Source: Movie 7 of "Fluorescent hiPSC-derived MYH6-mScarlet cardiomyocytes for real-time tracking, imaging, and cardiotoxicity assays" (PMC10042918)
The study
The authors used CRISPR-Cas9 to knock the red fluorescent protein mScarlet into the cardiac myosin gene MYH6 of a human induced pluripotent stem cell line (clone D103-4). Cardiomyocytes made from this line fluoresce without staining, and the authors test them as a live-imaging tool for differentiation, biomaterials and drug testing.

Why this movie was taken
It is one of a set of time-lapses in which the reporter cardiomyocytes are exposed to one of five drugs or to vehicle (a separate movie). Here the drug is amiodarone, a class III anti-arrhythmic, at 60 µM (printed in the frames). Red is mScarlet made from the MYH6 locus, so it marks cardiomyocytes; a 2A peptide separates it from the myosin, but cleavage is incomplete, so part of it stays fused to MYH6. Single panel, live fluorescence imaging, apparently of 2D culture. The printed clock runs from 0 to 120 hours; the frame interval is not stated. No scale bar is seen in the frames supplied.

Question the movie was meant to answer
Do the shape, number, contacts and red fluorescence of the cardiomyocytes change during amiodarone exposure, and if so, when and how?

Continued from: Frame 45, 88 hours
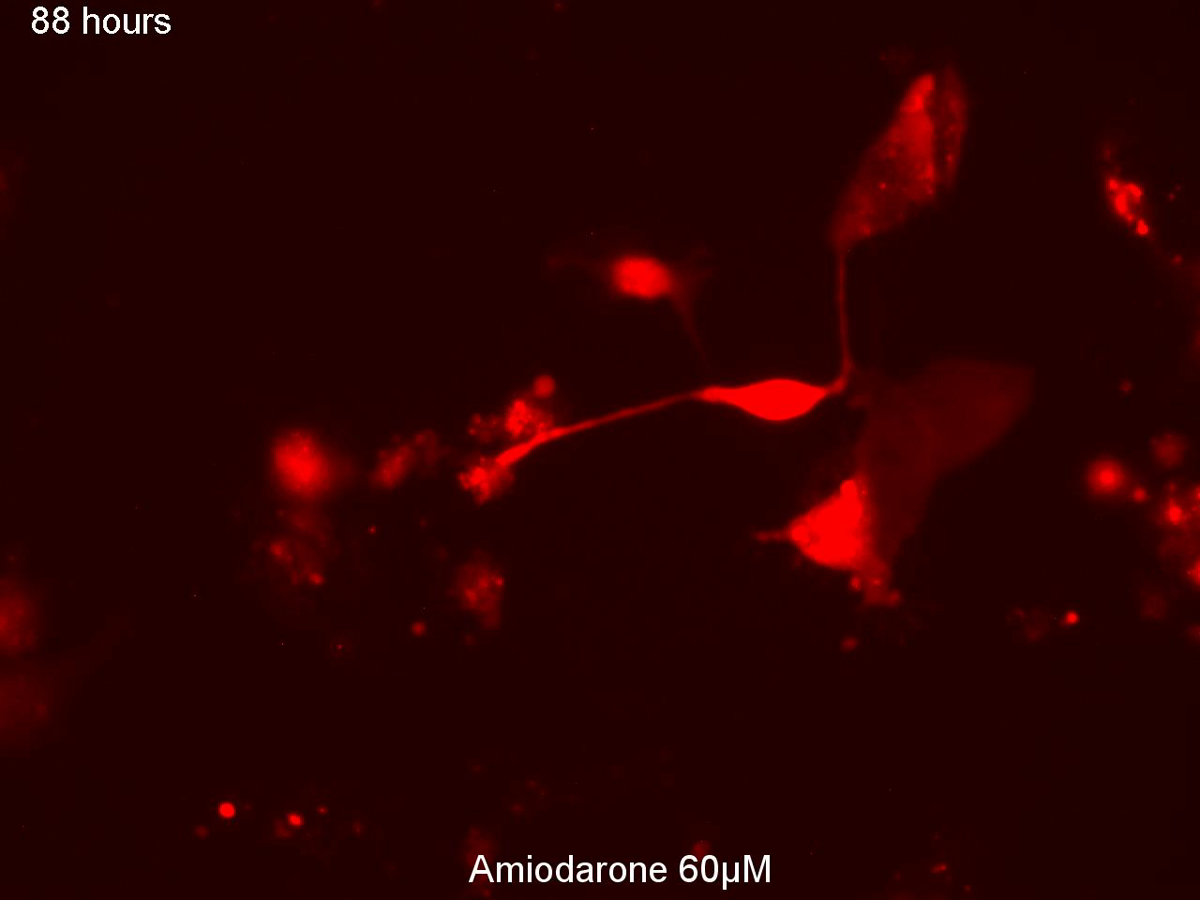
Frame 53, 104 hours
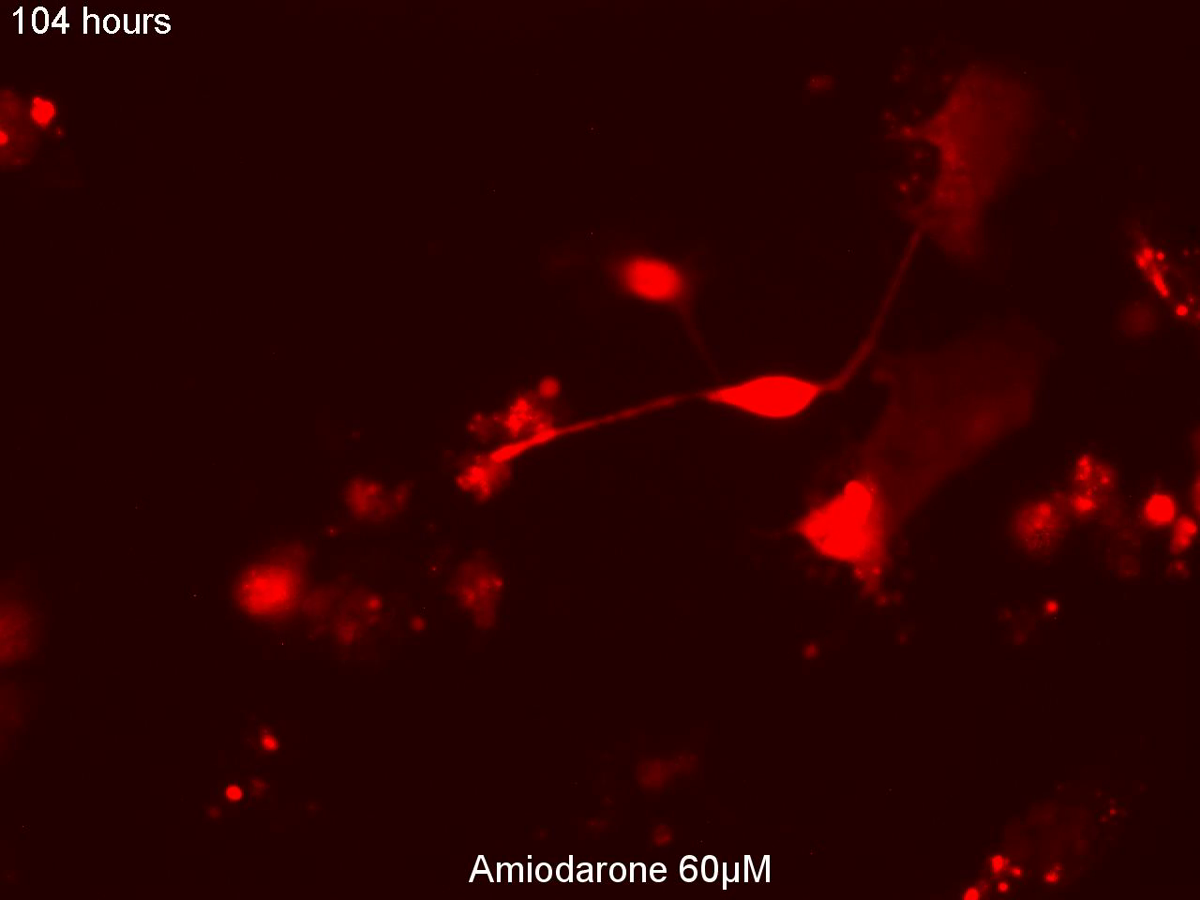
No attached survivor clearly dies in this interval. Instead, the cell above the bridge cell re-spreads, so contraction among the survivors is not one-way. By 92 hours its compact, lower end has opened into a thin skirt, and by 104 its body has shifted outward, broader and dimmer, leaving granules along the withdrawing margin. That resembles actin-driven protrusion with trailing-edge retraction; dimming probably reflects thinning, though early leakage is possible. A round void with granules inside appears by 100 hours and opens to the outside by 104, so this one fits a margin-enclosed gap or ruptured vacuole better than a nucleus.

The bridge cell's arm follows its moving partner, swinging oblique, lengthening and dimming while its sharp corner eases, probably as a local anchorage releases. Its body holds its mScarlet. The granule-rich cell rounds further and shortens its spike. Between 96 and 100 hours a rounded, detached body becomes dim and granular, probably another membrane failure.

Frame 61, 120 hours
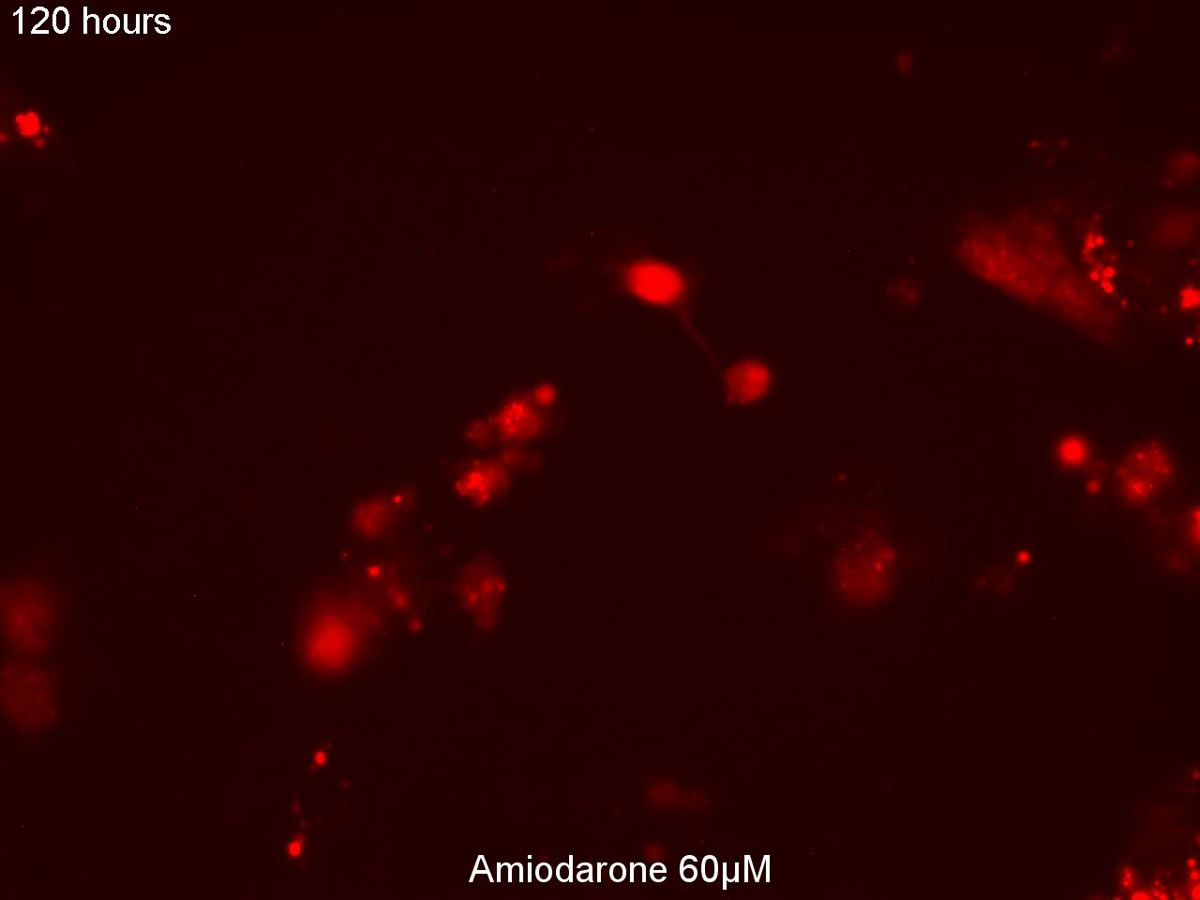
The last connected cardiomyocytes fail abruptly: the network is intact at 108 hours and gone in the next new image, at 112. The bridge cell loses both long arms and becomes a compact ball still saturated with mScarlet, while the far end of its left-behind arm lies as a bright, crumpled stump on the old remains. Recoil to both sides suggests the arm parted under tension, and loss of anchorage seems to come before reporter loss. By 116 hours ball and stump have both dimmed sharply, probably because soluble reporter leaks out. In the same four hours as the snap, the granule-rich cell and its pale neighbour give way to one dim, granular, drifting remnant, consistent with rupture and detachment. Shared tension could link these collapses, but so could parallel toxicity; their order is unresolved.

The cell above, freed of the bridge arm, keeps its diffuse mScarlet and changes from polygon to wedge as it moves outward, so its re-spreading at 104 hours was probably motility rather than early death. The upper neighbour also stays bright, its thread still reaching the dying bridge cell. At 120 hours few cells look intact, whereas the vehicle field keeps its spread, fluorescent cells to the same time; this supports a drug effect, within the limits of one field each.

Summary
Human iPSC-derived cardiomyocytes hold their shape by balancing actomyosin tension against adhesion to substrate and neighbours. mScarlet from the MYH6 locus marks them while it is retained. At 0 hours they formed a spread, connected island with scattered outliers, many already containing bright granules. A few fringe cells were lost by 8 hours; over 20 hours the rest became tauter and gaps opened. More isolated cells went between 20 and 32 hours, though one at the far edge lasted to 84–88. Collapse reached the island by 40–44 hours and its bright flank by 48–56, leaving a sparse network joined by thin strands. That network remodelled until 72 hours, lost another cell by 76, then failed between 108 and 112 hours. By 120 hours mostly granular remnants remained, with a rounded cell and a wedge-shaped one keeping diffuse mScarlet. Failing adhesion under persistent tension, then membrane failure, probably explains much of this. In other hiPSC-cardiomyocytes, amiodarone cut nuclear counts by about a third at 10 µM, detached cells at the highest dose tested, and disturbed adhesion genes at 1 µM (PMC12408628). Its known channel block, mitochondrial injury and lysosomal loading could contribute here, but none was measured.

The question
Shape, number, contacts and fluorescence all change, and the vehicle movie helps to say which changes go beyond ordinary culture. Shape and contacts change first, but vehicle cells also reshape, gather granules and form round voids, and lose a similar share of spread area by 24 hours (about 15%, against 17% with amiodarone). The early tautening is therefore not a clear drug effect. The fields part after that: by 56 hours the fluorescent area is less than half its starting value with amiodarone, and by 120 hours it has fallen by 70–80%, against less than 10% with vehicle. Number falls at 4–8 and 20–32 hours, then in waves at 40–56, 72–76 and 108–112 hours. Fluorescence follows no single course: contracting cells often brighten, probably by thickening, whereas dying cells lose diffuse mScarlet but keep granules. The steady vehicle signal argues against bleaching. The clock advances every two hours, but each image is shown twice, so no time is known better than four hours. Saturation, drifting debris and defocus limit intensity measurements, and one field per condition gives no death rate. Neither beating nor cause of death is resolved.

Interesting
First, diffuse and granular mScarlet part company at death: remnants keep clumps for many hours, so total fluorescence could overestimate survival. I am confident of the pattern, but not that the clumps are lysosomes. mScarlet is known to withstand lysosomal acid and proteases (PMC10085801), which would fit; but vehicle cells carry clumps too, so they are not a drug signature. Lysosomal, phospholipid and membrane-integrity dyes would test this.

Second, tension may influence when connected cells fail. By 112 hours the bridge cell had balled up, its arm had left a crumpled stump, and the granule-rich pair had also collapsed; ball and stump dimmed only by 116, suggesting anchorage loss before leakage. That order is fairly secure for the bridge cell, but mechanical coupling to the pair is a guess. Faster imaging with caspase and membrane markers, cutting a strand with a laser, or inhibiting myosin would test it.

Third, the cell above the bridge had begun to re-spread by 92 hours and moved outward through 120, implying a working cytoskeleton in a stressed survivor. Movement is clear; partial dedifferentiation or lower drug uptake is speculative. Actin and sarcomere reporters, with single-cell drug measurements, could distinguish these.

